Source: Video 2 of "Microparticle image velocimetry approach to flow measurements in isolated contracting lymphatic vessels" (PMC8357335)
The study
The authors build a microparticle image velocimetry system with a pulsed LED light source, to measure fluid flow inside lymphatic vessels isolated from rats and cannulated between two pressure reservoirs.

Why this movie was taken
It films the valve region of a rat mesenteric lymphatic vessel. The bath is an albumin-enriched physiological solution at 36-38°C. The fluid is seeded with 1 µm non-fluorescent polystyrene particles. The inflow reservoir is higher than the outflow (axial pressure gradient -0.5 cm H2O, called favorable); translumenal pressure is 2 cm H2O. Single grey panel: light delivered from above at an angle is scattered by vessel wall, valve and particles, with no fluorescent marker. 20x objective, recorded at 500 frames per second with pulsed light; playback timing is not stated. No clock or scale bar is visible in the frames supplied; the camera calibration was 0.573 µm per pixel, but the movie may have been rescaled.

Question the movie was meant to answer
How do the particles and the vessel behave over time around the valve under this pressure setting?

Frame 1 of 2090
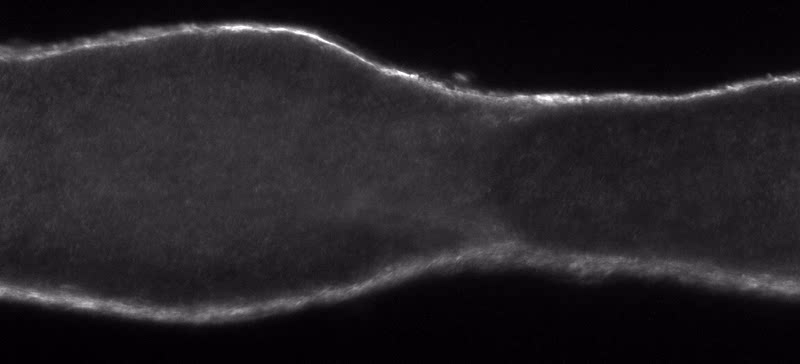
A collecting lymphatic moves lymph by pairing a contractile muscle-covered wall with one-way valves. Two thin endothelial leaflets on a matrix core arise from the wall at a narrow valve base and reach into a wider sinus downstream. In intact vessels, spontaneous contraction of the lymphatic muscle pushes lymph forward, and reversal of the pressure difference closes the leaflets. Here the reservoirs supply a small favorable gradient at low distending pressure, so the experiment asks how passive forward flow and the vessel's own pumping combine at the valve, with the particles reporting fluid movement.

The vessel is now well filled: its smooth scattering walls are bowed outward, and the sinus is about 1.7 times as wide as the constricted valve base. This fits the filling phase, although one frame cannot establish whether the muscle is relaxed. Faint tissue extends from the constriction into the sinus, with a darker pocket between it and the wall, probably a leaflet and the space behind it. That would place upstream on the tubular side and forward flow toward the bulge. I see no clear line of leaflet closure across the lumen, and the gradient favors an open valve, but the leaflet edges are too faint to be sure. Fine lumen texture probably comes from the suspended particles; flow direction and speed need later frames.

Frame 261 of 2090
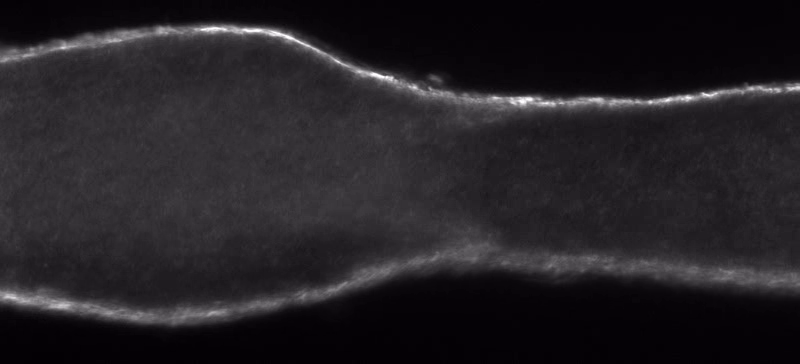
The vessel stays filled for more than half of this interval while fluid runs steadily forward: particles travel from the tube through the valve base into the sinus, about twice as fast in the narrow tube as in the wide sinus. This supports the tube as upstream and an open valve, as the favorable gradient predicts. From about frame 150-170 the wall starts to move, probably at the onset of a spontaneous contraction. The whole visible wall slides toward the sinus side, and by the end the far end of the tube has lost about 5-6% of its width, while the sinus and valve base stay nearly the same.

The fluid responds with the wall: forward speed rises to about two and a half times its resting value in both chambers, far more than the wall's own slide. Much of this rise precedes visible narrowing of the tube, so part of the drive must lie out of view, probably a squeeze farther upstream.

Lymphatic muscle can also shorten the wall lengthwise, so the slide could be a pull from muscle already active beyond the sinus. The site of initiation is not yet clear. The presumed leaflet moves with its base, and no closure line appears.

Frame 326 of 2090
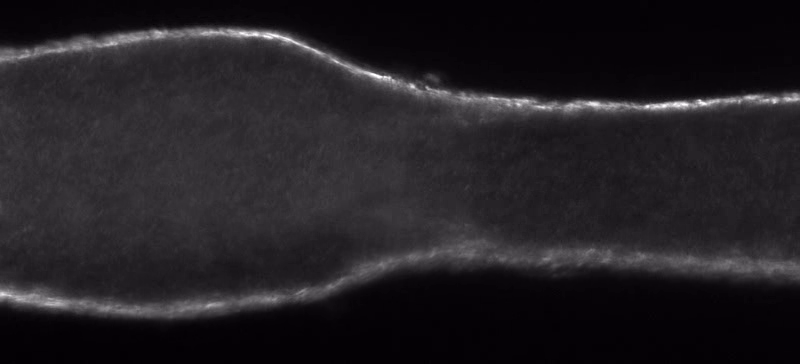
The tubular segment is now contracting around its circumference, so the lymphatic muscle there is probably active and not just being stretched lengthwise by a pull from beyond the sinus. Wall landmarks slide a little further toward the sinus and then almost stop by about frame 293, yet the two walls keep closing in. By the end the far end of the tube has lost roughly another tenth of its width, its middle about 7%, the valve base nearly 5% and the sinus about 2-3%. The contraction is therefore further advanced on the upstream side.

The squeeze adds to the reservoir-driven flow. Particles keep moving from tube to sinus, and near frame 290-310 their speed peaks at nearly three times the resting value before it begins to fall. The leaflet tissue and its darker pocket persist without a closure line, and fluid passes freely through the base, so the valve is open. The fall in speed while the tube is still narrowing suggests that pressure downstream is starting to rise, probably as the sinus muscle joins in.

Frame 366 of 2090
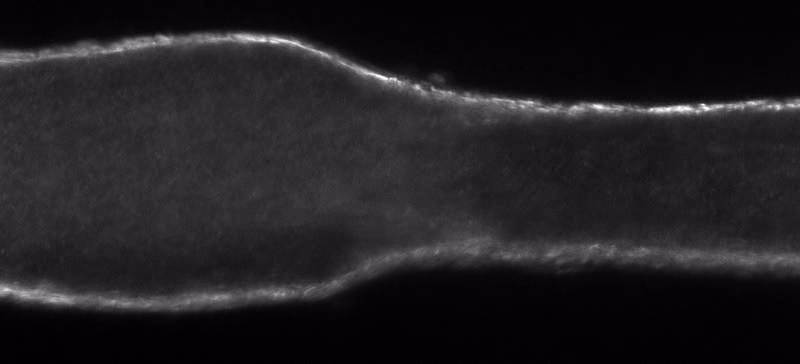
The contraction now involves the sinus as well as the tube, which makes a coordinated lymphatic muscle twitch more likely than a local squeeze on one side of the valve. The far end of the tube loses about another 7% of its width, the sinus roughly 3-5%, with both of its walls moving inward, and the valve base about 4%. The base is therefore not held rigid at this stage.

The earlier slide toward the sinus has ended. Wall tissue on both sides of the valve now drifts slightly back toward the tube, probably as lengthwise tension shifts to the tube's contracting muscle.

Forward flow is losing speed. Particles still pass from tube to sinus, so the valve is open, but in the tube they slow from about twice to about one and a half times the resting speed, while the outer sinus slows less. The sinus is now squeezing its own content onward, which keeps its outflow up and probably raises the pressure that the tube must push against. The leaflet and the darker pocket behind it remain, with no closure line.

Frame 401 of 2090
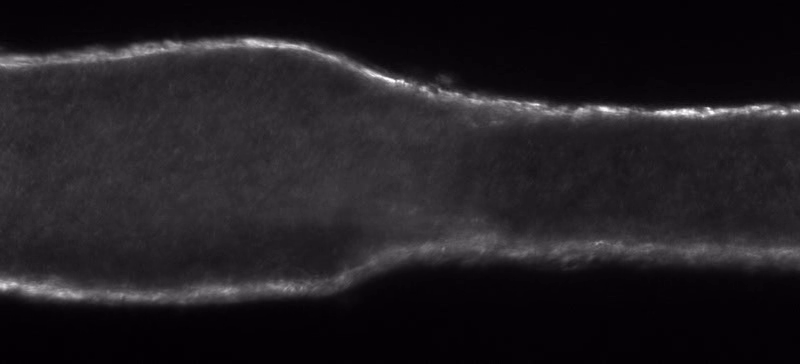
The lymphatic muscle keeps shortening on both sides of the valve, and the contraction is becoming more even along the vessel. The far end of the tube narrows by about another 6%, while the sinus and the valve base each lose about 4-5%. The change is smooth, with no pause or rebound, so the vessel has not begun to relax.

The slow drift back toward the tube is now clearer: the sinus wall, valve base and leaflet root move that way together, while the tube wall shifts less. The wall is therefore probably shortening lengthwise as well as squeezing, though uneven tension beyond the view could do the same.

The new event is in the fluid. Particles in the tube slow, stop and, from about frame 393, begin to move backward, away from the valve, first in the far part of the tube. Particles in the sinus keep moving forward and out. Forward passage through the valve is therefore almost stopped, and the tube starts to empty toward the inflow side. The sinus's own squeeze has probably raised its pressure to match the tube's. No leaflet line yet crosses the lumen, so the pause comes before visible closure.

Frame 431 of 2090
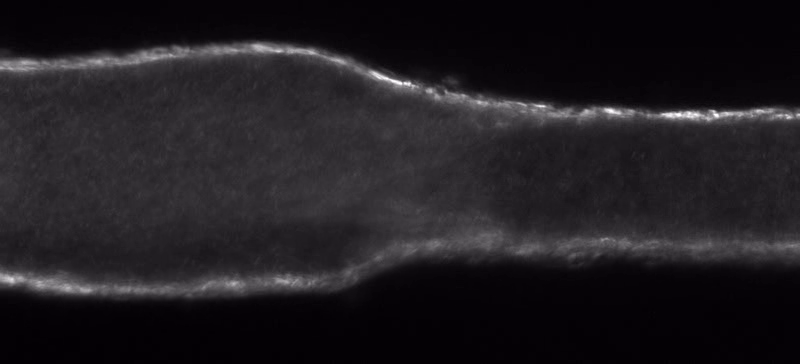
The lymphatic muscle is still contracting on both sides of the valve, with no sign of relaxation. Both chambers narrow smoothly: the far end of the tube loses roughly another 5% of its width, the sinus about 4% and the valve base about 3%.

The wall is also shortening lengthwise. Sinus wall landmarks slide furthest toward the tube, the valve base and leaflet root somewhat less, and the tube wall least, so wall segments on both sides of the base are drawing together. In rat tail lymphatics many muscle bundles around the valve run lengthwise (PMC7125298), which would suit local shortening, although shifting tension outside the view may contribute.

Fluid now parts at the valve. Tube particles move backward, sinus particles move forward and faster toward the outer end, and near the base there is little net movement. Each chamber is emptying away from the valve, so little is passing forward through it. Faint oblique strands near the base become clearer by the end. They may be leaflet edges or gathered folds and do not form a convincing closure line, so the leaflets are probably still apart with nearly equal pressure on their two sides.

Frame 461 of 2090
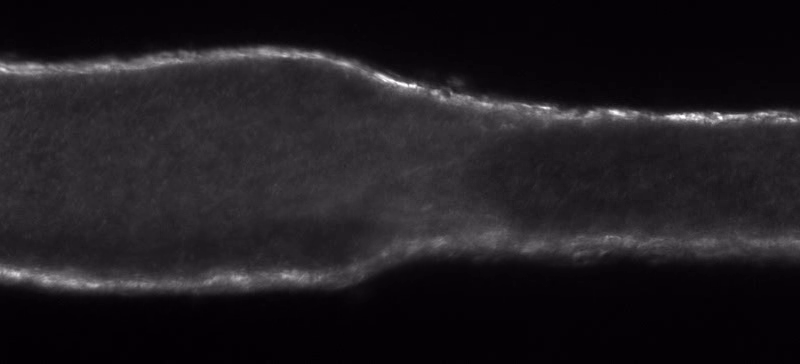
The lymphatic muscle is still shortening around both chambers at a similar rate. The sinus loses roughly 4% of its width and the far end of the tube about the same, while the valve base changes least. The sinus wall and valve base keep sliding toward the tube, and the tube wall moves the same way at about two thirds of their speed, so lengthwise shortening continues and relaxation has not begun.

The new event is reflux at the valve. Backward flow in the tube strengthens sharply near the end, to about twice the resting forward speed, and particles in the near sinus also turn back toward the base. The tube's own narrowing is too gradual to supply this burst, so some fluid is probably returning through a valve that is not yet shut. In lymphatic valves generally, a little backflow can precede closure because closing needs a minimum pressure difference (PMC7464955).

At the same time a curved border, opening toward the tube, sharpens in the lumen at the valve base. It is probably a leaflet surface beginning to swing or billow inward with the reversing flow, although deformation of its root could contribute.

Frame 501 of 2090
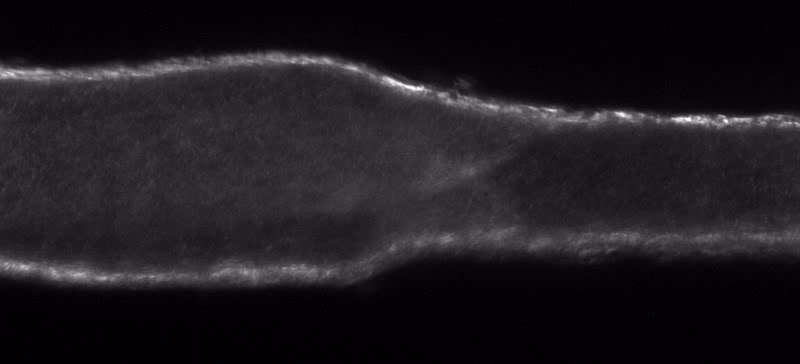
The valve is now closing against reflux. In the first half of the interval a straight oblique strand sharpens from one wall at the valve base, meets a fainter limb from the opposite side, and the two form a V pointing into the sinus. The strand then thickens and brightens toward mid-lumen. Meanwhile particles run backward in the tube at about twice the resting forward speed, and those in the middle of the sinus turn back too. At about frame 480 this stops abruptly on the sinus side: sinus particles turn around and flow outward again, while backward flow in the tube drops by about half.

This matches leaflets swept inward by reversed flow and then checking it. At 500 frames per second the strong reflux lasts roughly 0.05 s. The timing makes leaflet surfaces much more likely than wall folds or particle scatter, although a perfect seal is not shown.

The muscle has not slackened: the tube and outer sinus each lose about 5% of their width, the base about 3%, and the wall slides on toward the tube. The rising pressure in the squeezing sinus is probably what shuts the valve.

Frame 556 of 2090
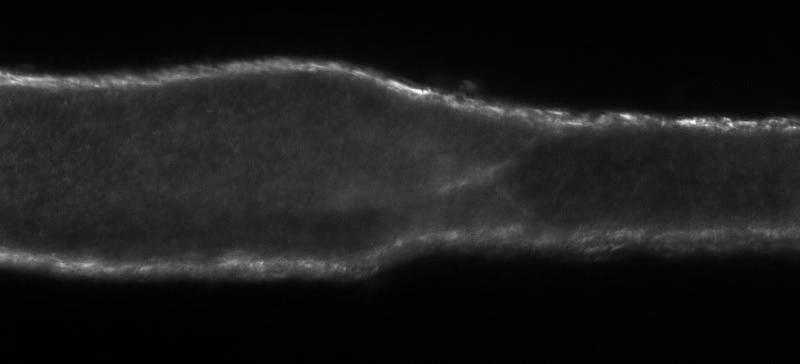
The valve now separates two emptying chambers. Particles in the sinus move forward and out, faster toward its outer end, while particles in the tube move backward, away from the valve, and slow from about the resting speed to half of it. Little movement crosses the base. With muscle squeezing on both sides, this divided flow is strong evidence that the leaflets are closed or nearly closed, though a small leak cannot be excluded. The sinus is thus ejecting downstream, and the visible tube is sending its fluid back toward the inflow.

The leaflets agree. The second limb of the V sharpens until both limbs can be traced from opposite walls. They join near mid-lumen, and a short bright strand continues from there into the sinus, making a Y. Two leaflets pressed together, with the stem as their apposed edges, would look like this.

The lymphatic muscle keeps shortening: the sinus loses roughly 5-7% of its width and the far end of the tube about 6%, with the pace beginning to ease toward the end. The sinus wall still slides toward the tube, and nothing has re-expanded.

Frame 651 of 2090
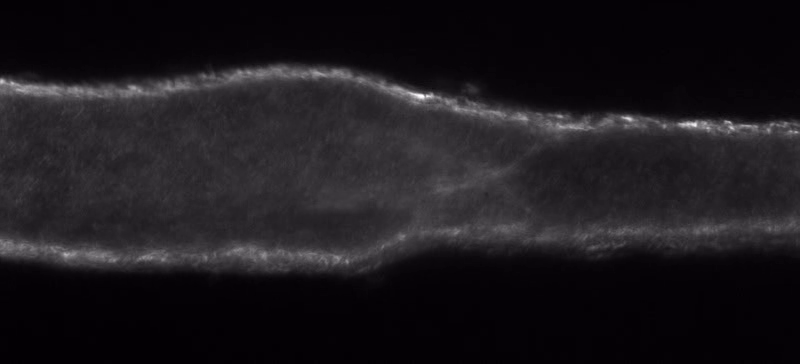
The lymphatic muscle is still squeezing both chambers and has not started to relax. The sinus loses roughly 9% of its width toward its outer end and about 6% at its widest part. The far end of the tube narrows by about 6%, slowing toward the end, and the valve base changes least. Lengthwise sliding has nearly stopped: wall landmarks beside the valve hold their places. Pull along the vessel is probably balanced on the two sides of the base while circumferential shortening goes on.

Flow stays divided at the valve and weakens. Sinus particles still drift forward and out, while tube particles creep backward and almost stop by the end. The shrinking sinus therefore empties downstream and the tube upstream, with little exchange between them, as expected across closed leaflets.

The V's junction creeps slightly toward the tube, although the wall hardly moves. The stem becomes longer but more diffuse, and the second limb fades by the end. Leaflets pushed back by higher sinus pressure could shift this way. Because flow has not resumed through the base, the fading limb is more likely a change of tilt or scattering than reopening.

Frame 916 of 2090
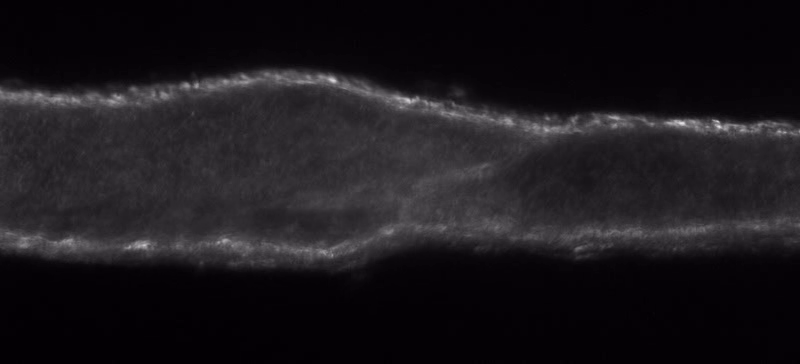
The twitch reaches peak constriction here, first in the tube. The tube is narrowest from about frame 690 to 870 and has begun to re-expand, by 2-3%, by the end. The sinus goes on narrowing, losing roughly 8% toward its outer end and about 5% at its widest part, mostly by frame 783, and then holds.

Fluid comes to rest with the walls. The last outward drift in the sinus fades, and by about frame 800-830 particles hardly move on either side of the valve. With the chambers steady, the reservoir gradient alone should drive forward flow as it did at rest, yet none crosses into the sinus. Closed leaflets, held by pressure still raised in the sinus and beyond, would explain this, with the narrower lumen adding resistance. Near the end tube particles begin to creep toward the valve, as its refilling starts.

Lengthwise movement has reversed: sinus, valve base and tube slide toward the sinus nearly together, probably a pull from muscle beyond the sinus or easing of tension on the tube side. The strand travels with the base. The V's second limb stays faint, but a rounded edge now runs from the strand to the lower wall, probably a leaflet's bulging surface or free margin.

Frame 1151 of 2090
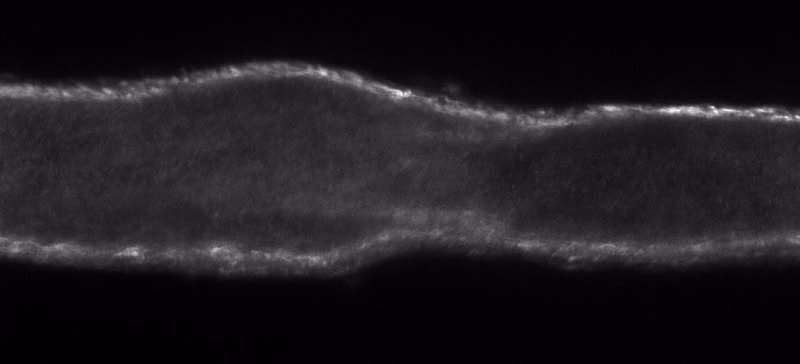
The lymphatic muscle is relaxing and the vessel enters its refilling phase, led by the upstream tube. The tube widens slowly at first, then steadily to roughly a quarter above its narrowest width. The sinus gains only about 7%, so its relaxation or filling lags behind. Wall landmarks creep slightly further toward the sinus.

The order at the valve is clear. As the tube widens, its particles drift toward the valve while sinus fluid still stands nearly still, so the tube fills behind closed leaflets. The mid-lumen strand then fades, from about frame 933 to 1030, and a bright band appears along one wall of the valve base, probably the leaflet swinging back. From about frame 990-1000 sinus particles start forward too, and flow through the base accelerates. By the end, speeds are two and a half to three times resting in the tube and nearly twice resting in the sinus.

Reopening therefore probably came when falling sinus pressure let upstream pressure push the leaflets apart. The restart of forward flow as the strand leaves supports a closed valve before and an open one now. The sinus is filling from the tube.

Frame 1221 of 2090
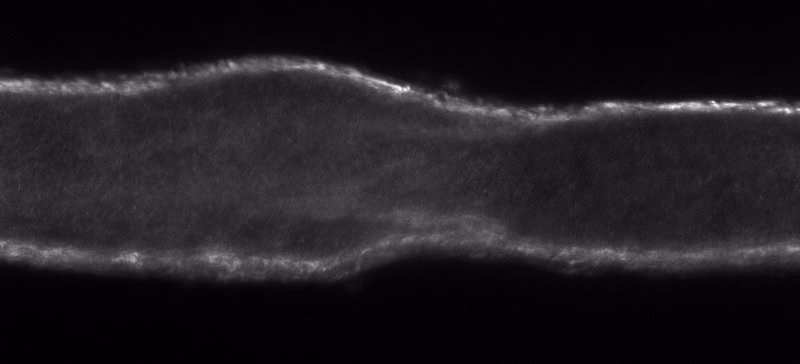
The lymphatic muscle keeps relaxing, and the sinus now takes a clearer part in refilling. The tube widens by roughly another 6-10%, most at its far end, and the sinus and valve base by about 5%, with both walls of each chamber moving outward smoothly. The sinus gained only about 7% over the whole of the much longer previous interval, so its expansion has sped up. Wall landmarks barely slide lengthwise, so this phase is mainly circumferential.

Forward flow surges through the open valve. Particles in the tube speed up to about five times their resting speed, and those in the sinus to more than four times, all moving downstream. The outer sinus flows forward as fast as its middle, so the sinus fills from the tube and not backward from the outflow side. The reservoirs have not changed, so the extra drive probably comes from the relaxing wall: in isolated rat mesenteric lymphatics, expansion after contraction lowers the pressure and sucks fluid in through the inlet valve (PMC5608746).

The presumed leaflet lies as a band near one wall, with the darker pocket behind it, and a fainter strand runs along the opposite wall, perhaps the second leaflet. Together they resemble a funnel into the sinus.

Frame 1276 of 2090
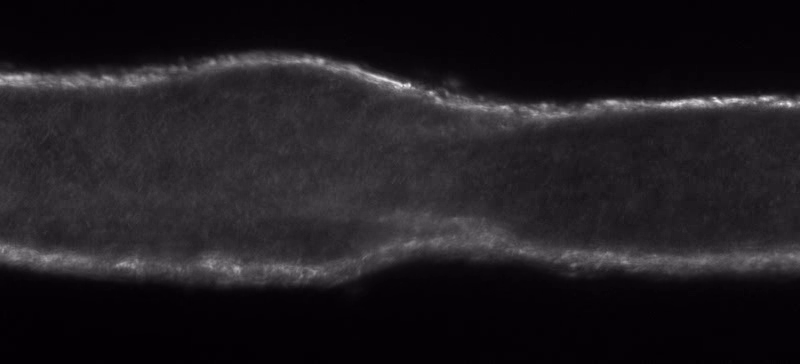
The vessel goes on refilling as the lymphatic muscle relaxes, with the tube and sinus now expanding almost in step. The tube's far end gains roughly 7% in width, its part nearer the valve about half that, the sinus about 4-6% and the valve base about 4%. The tube's flare away from the valve, flattened by the contraction, is returning. The stiffer base probably restrains the adjacent wall, although that part of the tube is also already closer to its resting width. Lengthwise sliding remains negligible, and neither chamber has reached a plateau.

Forward flow is still accelerating, to about six times resting speed in both chambers. Only a small part of this flow is needed to widen the visible sinus, so most of it passes on downstream, probably into vessel beyond the view that is also refilling.

The valve keeps its funnel shape: the leaflet band stays near one wall with the darker pocket behind it, and a fainter border curves in from the opposite wall. The sharp step between the darker tube lumen and the hazier sinus softens, probably as fast inflow sweeps past the leaflets or as a leaflet flattens.

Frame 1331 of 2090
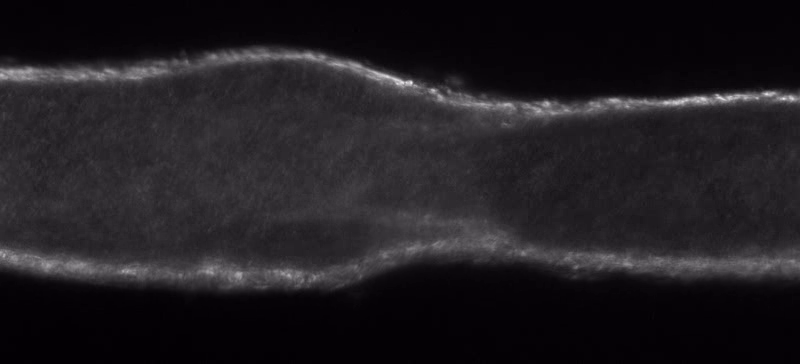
The lymphatic muscle is still relaxing and both chambers keep refilling, without a plateau yet. The tube's far end gains roughly another 6% in width, slightly less than over the previous equal interval, so its recovery may be starting to slow. The outer sinus widens by about 5% and its widest part by about 4%. Because this outer end lost more of its width late in the twitch, its catch-up fits later relaxation there, although local filling could also contribute. The valve base widens by about 3%, and wall landmarks do not slide appreciably lengthwise.

Forward flow gains speed only slowly now and approaches a maximum, six to seven times resting speed in the tube and about the same in the sinus. Tube, middle sinus and outer sinus all flow downstream, so the open valve carries both the refilling and a large through-flow.

The presumed leaflet becomes a flatter, thinner band along the wall, while the darker pocket behind it shows more clearly and its faint border can be traced into the sinus. A leaflet pressed aside by the fast stream while its root stretches would look like this, though a change in tilt could too.

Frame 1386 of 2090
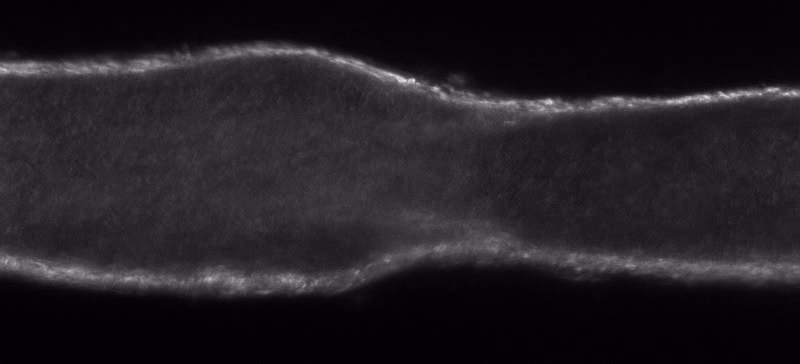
The lymphatic muscle is still relaxing, and the refilling surge reaches its height. Particle speed levels off at about seven times resting in both chambers, all directed from the tube through the open valve and out of the sinus. The far end of the tube gains about 5% in width, a little less than over the last equal interval, while its part nearer the valve gains only 1-2% and is almost back to its resting size. The outer sinus widens by about 5% and its widest part by about 4%, with no sign yet of slowing, as expected if its relaxation came later. The valve base widens by about 2%, and wall landmarks hardly slide.

The leaflet band stays beside the wall, and its faint extension into the sinus blurs. The darker zone behind it spreads along the same wall toward the outer sinus. Particle speed falls steeply from mid-sinus toward this wall, so the dark zone probably marks a slow layer sheltered behind the leaflet beside the fast central jet. Altered scattering as the wall moves could also darken it. No strand returns to mid-lumen, and the valve is open.

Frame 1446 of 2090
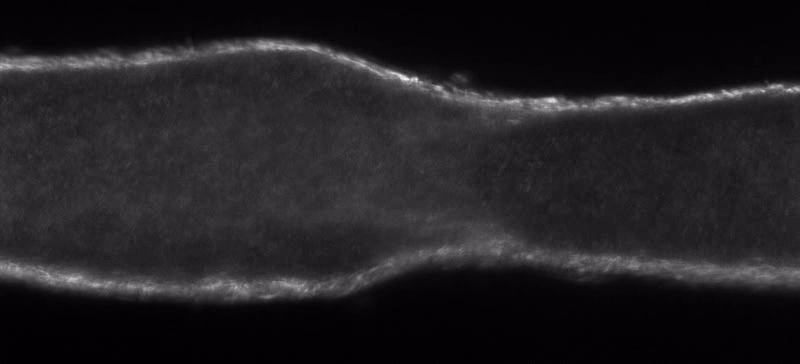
The lymphatic muscle is still relaxing, and the outer sinus now leads refilling. Both of its walls move outward smoothly, adding about 5% to its width, while its widest part gains about 4%. This evens out the sinus profile and again fits later relaxation at the outer end, although a late pressure rise or more compliant wall there could do the same. The far end of the tube gains about another 4%, less than before, so its refilling is slowing. The valve base widens by about 2%, and lengthwise sliding is negligible.

Forward flow stays near its maximum, about seven times resting speed, and begins to ease by the end. The surge thus peaks while the walls are still moving outward, which fits a drive supplied by the expanding vessel that weakens as expansion slows.

The leaflet band remains beside the wall, hazier toward the sinus, with no strand crossing the lumen, and fluid passes straight through the open valve. The dark zone behind it persists but changes outline from moment to moment without a steady advance, as an edge between a fast stream and a slow, sheltered layer might do.

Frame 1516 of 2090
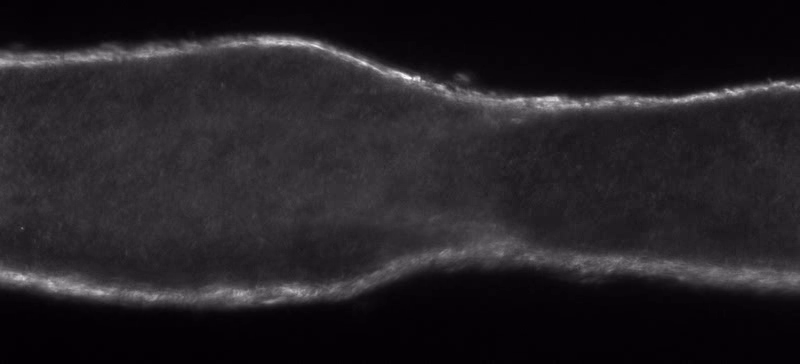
The lymphatic muscle is still relaxing, but refilling is losing speed. Over a slightly longer interval than last time, the outer sinus gains about 4-5% in width, its widest part about 4% and the far end of the tube about 3%. The valve base gains 1-2%. The sinus therefore still leads, as expected when muscle tension nears its resting level and wall stiffness increasingly balances the distending pressure. Both walls keep moving outward, so the vessel has not reached a diastolic plateau. Any lengthwise slide is slight, toward the tube.

Forward flow now clearly declines, from about seven to about six times resting speed, in tube and sinus together. The vessel's recoil is probably supplying less extra drive as it fills.

The presumed leaflet stays as a hazy band beside the wall, with the darker pocket behind it and no strand across the lumen. Particles move fastest in mid-sinus and progressively slower through the pocket, almost stopping beside the wall, with no backward stream there. The pocket is therefore a sheltered, slowly exchanged recess behind an open leaflet, though shading by the leaflet could add to its darkness.

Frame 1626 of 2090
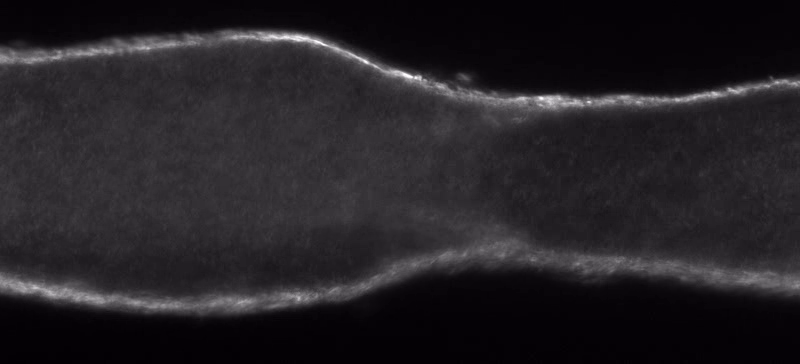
The lymphatic muscle is in the late, decelerating part of relaxation, and the sinus still leads refilling. The sinus gains about 4-5% along its length. The far end of the tube gains only about 2%, although this interval is half again as long as the last, so both chambers are expanding more slowly. This fits falling muscle tone, with passive wall stiffness taking up the distending pressure, but there is still no true diastolic plateau. The valve base hardly widens, and lengthwise sliding is negligible.

Forward flow falls steeply with the rate of filling, from about six to between three and four times resting speed, in both chambers. The link between the two supports the idea that wall recoil, added to the constant reservoir gradient, drives the surge.

The presumed leaflet ends the interval as a hazy, slightly more oblique band, with the darker pocket separating it from the receding sinus wall. It is probably held off the wall as the sinus widens behind it, though changed tilt could look the same. No strand crosses the lumen, and the valve stays open to forward flow.

